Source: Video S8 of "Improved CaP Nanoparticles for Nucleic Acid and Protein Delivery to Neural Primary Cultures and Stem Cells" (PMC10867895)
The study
The authors develop "teleofection", a two-step way of making calcium phosphate nanoparticles that carry nucleic acids or proteins into cultured primary neurons, neural stem cells and cell lines, and test what it can be used for.

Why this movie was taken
It is one of a set (Videos S4-S9) following single spine or axon structures in living transfected neurons; this one is an axon with en passant boutons (swellings along its length). The cells are cultured primary cortical neurons (rat or mouse; not stated for this movie) expressing GFP from a transfected plasmid, probably pLL3.7/Syn-Gfp. No other treatment is given. GFP fills the cell and outlines its shape; it is shown in greyscale, white being brighter. Single panel, 89 x 89 pixels, 179 frames. Confocal Z-stack imaging, 63x oil objective, at 25 or 65 days in vitro, one image every 2 min; no clock or scale bar is visible. The methods give about 0.066 µm per pixel, so the field may be about 6 µm wide if not rescaled.

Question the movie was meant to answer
What do the axon and its boutons do over hours in a teleofected neuron?

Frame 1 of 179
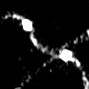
A cortical axon carries two en passant boutons, the swellings where it would normally make synapses along its course without ending. In other axons, such boutons house synaptic vesicles, release machinery and often a mitochondrion, while the thin shaft between them contains microtubules along which motors carry cargo. Boutons exchange vesicles and can grow, shrink, appear or disappear over minutes to hours. GFP fills the cytoplasm, so its brightness mainly follows local volume; it does not show vesicles, transmitter release or a postsynaptic partner. At one image every 2 min, the series should cover about 6 h, asking whether the boutons hold their place and how cytoplasm redistributes between them.

At the start the axon looks intact: two large, rounded boutons, probably 0.7-0.9 µm across if the scale holds, sit on a continuous curved process. Both saturate the display, so their internal changes in GFP will be hidden. The shaft between them is uneven, with an elongated thickening near the upper bouton that could be a small varicosity or a passing cargo that distends the axon. A fainter, thinner process passes the lower bouton, either crossing it or branching from it. Its broken look probably reflects a calibre near the detection limit, so it is not by itself evidence of degeneration.

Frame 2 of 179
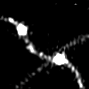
Both boutons persist and keep their spacing along the axon over these 2 min. They shift together by about 0.4 µm, if the scale holds, and the faint process shifts with them, so this is mostly sample or stage drift and not boutons travelling along the shaft. Their similar size suggests no large net gain or loss of cytoplasm, although saturation hides smaller exchanges.

The shaft between them looks less constant. Relative to the upper bouton, the elongated thickening now lies slightly farther away, with a dimmer neck and a small bead between them. GFP-filled cytoplasm may have been displaced toward the lower bouton, perhaps around a moving organelle, but one noisy interval cannot establish transport or its direction. The lower bouton's outline is more angular, with a point toward the thin process; this could be membrane remodelling or overlapping signal. The thin process still meets this bouton, leaving crossing versus branching unresolved.

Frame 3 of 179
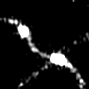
Both boutons persist, but each is now drawn out along the axon's axis, the lower one most clearly: it tapers into the adjoining shaft on its far side. Their centres are about 0.2 µm closer, if the scale holds, and this time they did not shift together, so drift alone does not explain it. The axon may have slackened or bent locally, or cytoplasm may have redistributed within the boutons so that their bright centres moved. With saturation and only one interval, I would not call this bouton migration.

The shaft beside the upper bouton now looks more continuous, while the bead nearer the lower bouton has dimmed. The thickening is smaller but keeps its distance from the upper bouton, which weakens the earlier suggestion of cytoplasm moving steadily toward the lower bouton. A local, fluctuating swelling fits better, although noise could contribute. The lower bouton's point toward the thin process has shrunk, so it was not a stable outgrowth.

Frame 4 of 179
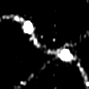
The two boutons have regained about half of the spacing they lost, separating by roughly 0.1 µm if the scale holds, while both also shift the same way by about 0.4-0.5 µm. Drift accounts for most of that displacement. The quick partial recovery fits a reversible flexing of the axon or a wobble in the boutons' apparent centres, and gives no support to bouton migration.

The lower bouton has lost its bright taper into the far shaft and is more compact, so that cytoplasm-filled extension was short-lived; the upper bouton also looks rounder. Between them, the thickening now resolves into two beads beside the upper bouton, with a dim gap beyond. Cytoplasm may be pooling locally where the shaft is narrow, but a thin shaft slipping out of focus would look the same, so the gap is not evidence of severing.

A faint arc now skirts the lower bouton toward the thin process. It could be a brief membrane protrusion or part of a crossing neurite, so branching remains undecided.

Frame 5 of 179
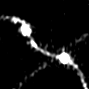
The axon is continuous between its boutons: the dim stretch of shaft from the last interval is filled with GFP again. That supports a thin shaft near the detection limit or briefly out of focus, not a break. Both boutons shift the same way by about 0.2 µm, if the scale holds, while their spacing widens by another 0.1 µm and so returns to what it was 6 min ago. They are holding their places, about 3.2 µm apart, under slight drift.

The thickening below the upper bouton has merged back into one elongated swelling at the same distance from it. A small varicosity, perhaps built around a stationary organelle, now fits better than passing cargo. The lower bouton again tapers into its far shaft, so this outline fluctuates from image to image. Its faint arc has gone and a short spike appears instead; with similar faint streaks nearby, I would not call it a filopodium.

The thin process now lines up on both sides of the lower bouton along a gently curved path, favouring a neurite that crosses the axon over a branch from the bouton.

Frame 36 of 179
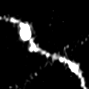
The axon has begun moving its swollen volume between sites, so the early stability did not last. The upper bouton first sat about 1 µm nearer its neighbour in single images and then for about 10 min. About 36 min into the recording, within one 2-min step, it returned and the lower bouton vanished from just beyond the crossing neurite while a swelling appeared about 1.2 µm nearer the upper bouton, on the near side of the crossing, if the scale holds. Drift would carry both the same way along with the crossing. Volume, perhaps with vesicle clusters or a mitochondrion, was probably exchanged along the shaft.

About 14 min later another swelling formed from narrow shaft just beyond the crossing. It wandered back and forth by about 1 µm, while the nearer swelling kept its place and then vanished within 2 min. The swelling now drawn out about 1.4 µm past the crossing is therefore probably this later one, not the original bouton carried steadily outward. Steps faster than the sampling leave transport speed unknown.

The upper bouton is back at its first site and looks longer. The varicosity below it keeps its place but is broader, at a sharper bend, fitting a stable site. The axon remains continuous.

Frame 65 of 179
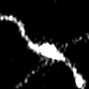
The upper bouton has left its place: a large GFP-filled swelling sits close to the crossing neurite, and only narrow, continuous shaft remains where that bouton stood. The move ended an hour of exchange. Within 2 min of frame 36 the upper bouton narrowed and a large swelling filled the varicosity at the bend, lasting about 24 min. That swelling then moved up the axon and merged with the upper bouton, so volume can flow both ways. The joint bouton made one 4-min excursion toward the crossing and returned, then 4 min ago moved within one interval from about 2.2 to 0.7 µm before the crossing, if the scale holds, and has not gone back. Drift cannot do that.

Past the crossing, the lower swelling also came and went, returning to the crossing several times before appearing about 2.2 µm beyond it. Late in the interval it was missing for 4 min while a swelling stood at the crossing, then reappeared. It is now about 1 µm farther out than at frame 36, but not by steady travel.

Cargo or vesicle clusters pulled by opposing motors, distending the axon as they go, would fit this stop-and-go movement, as would cytoplasm squeezed between sites; GFP cannot identify the contents, or show whether a synapse was attached.

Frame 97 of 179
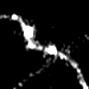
The axon has redistributed its swollen volume back up the shaft, mostly in steps of about 1 µm. The large swelling stayed just before the crossing for about 30 min after frame 65, while the one farther out disappeared from view. A swelling then appeared at the upper bouton's old place within 2 min as the large one shrank but persisted, which fits a split or transfer of part of its contents. About 10 min later the upper place was empty and the bend was swollen. At about 160 min, in one step, the pair at the bend and crossing gave way to a pair at the upper stretch and bend, each about 1 µm farther up, with little change in combined outline. Two packets may have moved together, or volume may have passed from one to the next.

The upper swelling has held since. Its neighbour has alternated: at the crossing for about 10 min with only a small lump at the bend, at the bend for about 16 min, and within the last 2 min at the crossing again, about 1.3 µm farther along, as the bend shrank. This direct exchange makes a packet of cytoplasm, perhaps with an organelle or vesicle cluster, shuttling between the two the simplest reading.

The crossing neurite brightened beside the axon a few minutes earlier, but it would matter as a source only if it were a branch, which is unproven. Travel is not one-way, and swellings recur at the bend and near the crossing, suggesting favoured stopping sites.

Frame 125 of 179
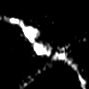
The axon goes on shuttling swollen volume between the same stretches of shaft. The upper swelling has stayed put over roughly an hour. Its neighbour kept to the near side of the crossing for most of that time, still about 1.8 µm away late in the interval, then within 2 min reappeared about 1.1 µm away, near the bend, if the scale holds. It has stayed near there for the last 6 min. A smaller swelling that formed at the crossing about 20 min ago remains there, so not all the volume moved. This restores the paired arrangement seen just before frame 97 and strengthens the idea of favoured stopping sites. In young cortical basket-cell axons, vesicle packets likewise appear and disappear repeatedly at the same sites, together with the boutons that contain them (PMC3512030).

A mitochondrion or vesicle cluster pulled alternately by kinesin and dynein could produce such back-and-forth steps. Cytoplasm draining from one site into another would look similar, and GFP cannot separate them.

The bend itself has become gentler, so the shaft is flexible and the bend is probably not a fixed trap. The thin neurite lines up on both sides of the axon, again favouring a crossing over a branch.

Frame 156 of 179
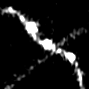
The axon has spread its swollen volume over three sites instead of two. The neighbouring swelling left the bend, returned to it for about 8 min, and has then kept within about 0.5-1 µm of the crossing for some 40 min. While it was at the bend the upper swelling jumped about 1 µm up the axon for 4 min and came back, so even the long-lived swelling can shift and return. It now lies about 2.2 µm from the crossing, if the scale holds. A brief swelling just past the crossing accompanied that return.

The present third swelling formed within 2 min from weakly filled, beaded shaft about 1 µm beyond the crossing, and has persisted for at least 6 min. In that same step, a smaller lump beside the upper swelling merged with it, and the joint swelling soon became compact. The middle swelling remained throughout, so the third was not simply that packet moving on. Probably cytoplasm, perhaps with vesicles or a mitochondrion, gathered from nearby shaft, although saturation prevents balancing volumes. Swellings also occupied the stretch past the crossing around frame 36, so it may be another favoured site.

The continuous shaft and local exchange fit bouton plasticity better than progressive degenerative beading. The thin neurite now runs clearly along one line on both sides, strengthening the case for a crossing.

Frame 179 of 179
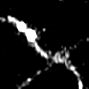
The axon has pooled its swollen volume into one bouton and split it again, all within the last 6 min, after a much quieter half hour. The third swelling, beyond the crossing, had given way to narrow shaft within 6 min of frame 156. The other two then kept their places for about 34 min, apart from one image in which the lower one vanished and the upper looked longer. Lying about 1.5 µm apart, if the scale holds, they became one large swelling near the crossing within 2 min. Small beads remained where the upper swelling had been, so its cytoplasm, perhaps with vesicles or a mitochondrion, probably passed through the shaft to its neighbour. Over the next interval the single swelling moved about 0.7 µm back up the axon, and in the last step two touching swellings, about 0.8 µm apart, stood still farther up, 2-3 µm from the crossing.

The upper swelling had occupied its stretch for about 3 h with few excursions, but that was a pause, not anchoring. The shaft at the crossing is dim and looped now, but was filled 2 min earlier; flexing or movement during the Z-stack could explain this, and severing is not shown.

Over about 6 h, the boutons repeatedly moved, merged and re-formed along a persisting axon; GFP cannot show whether synapses moved with them.

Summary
This axon treats its swellings as movable stores of cytoplasm. In other axons, boutons hold vesicles and often mitochondria, and exchange vesicles through the shaft (PMC2908741). GFP shows only where volume collects.

Over the first 8 min, two boutons about 3.2 µm apart (if the scale holds) kept their places while their outlines fluctuated. The upper one then shifted by about 1 µm and back, and at 36 min the lower one gave way to a swelling on the near side of a thin, probably crossing neurite; others formed beyond it. From 72 to 94 min a large swelling stood at the bend, then merged into the upper bouton. The joint bouton moved to just before the crossing at 124 min and stayed about 30 min, its old site mostly narrow shaft except at about 142-150 min. At 160 min swellings stood again at the upper stretch and the bend. The upper one persisted until 350 min, with one clear 4-min excursion at about 266 min, while its neighbour alternated between bend and crossing before settling near the crossing. A third swelling stood beyond the crossing from about 304 to 314 min. In the last 6 min two became one, then two touching swellings reappeared. Probably transported organelles or cytoplasmic flow moved the volume; the axon persisted throughout.

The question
Over about 6 h, the boutons of this axon moved, changed shape, merged, split and re-formed, and the axon survived. The movie answers this partly. It is clear for shape and position measured against the crossing neurite, which removes stage drift: frames 1-5 show brief stability, 36 and 65 show relocation, 97 and 125 show reversal, 156 shows a third swelling and 179 shows regrouping. Two sister movies, of a spine and of axon terminaux boutons, keep their main structures in place for over 4 h if imaged at the same interval, so the imaging alone does not create such jumps. Continuous shaft in most frames argues against progressive degeneration; the dim, looped stretch at frame 179 remains unresolved.

Saturation hides volume and 2-min sampling obscures identities and speeds. GFP cannot show whether these swellings were working synapses. One axon without an untransfected control cannot show that teleofection was harmless.

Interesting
1. Swellings returned repeatedly to the upper stretch, the bend and the near side of the crossing. Local microtubule ends, adhesion or contact with the other neurite could make these stopping sites. In cortical basket-cell axons vesicle packets also recur at the same sites (PMC3512030). I am fairly sure of the recurrence, unsure of the cause. Labelling microtubules, and comparing crossings with uncrossed shaft, would test it.

2. Swelling positions changed by about 1 µm or more within 2 min after pauses, in both directions, and twice both swellings of a pair moved up the axon in the same step (at about 36 and 160 min). Cargo pulled by opposing motors could do this, as could cytoplasm draining between sites. In other axons freed vesicles move in actin-dependent bouts of about 1 µm (PMC7578807), but one vesicle would not make such a swelling. The shifts are clear; the mechanism is a guess. Imaging mitochondria and synaptophysin with GFP every second, unsaturated, with motors or actin inhibited in turn, would distinguish them.

3. Large swellings apparently fused and split, as in the last 6 min. If vesicle clusters follow, neighbouring boutons may share one pool; if not, this is volume exchange without synaptic change. I am fairly sure of the shape change, unsure about identity. Photoactivating GFP in one swelling, with bassoon and postsynaptic labels, would show what transfers and what stays.

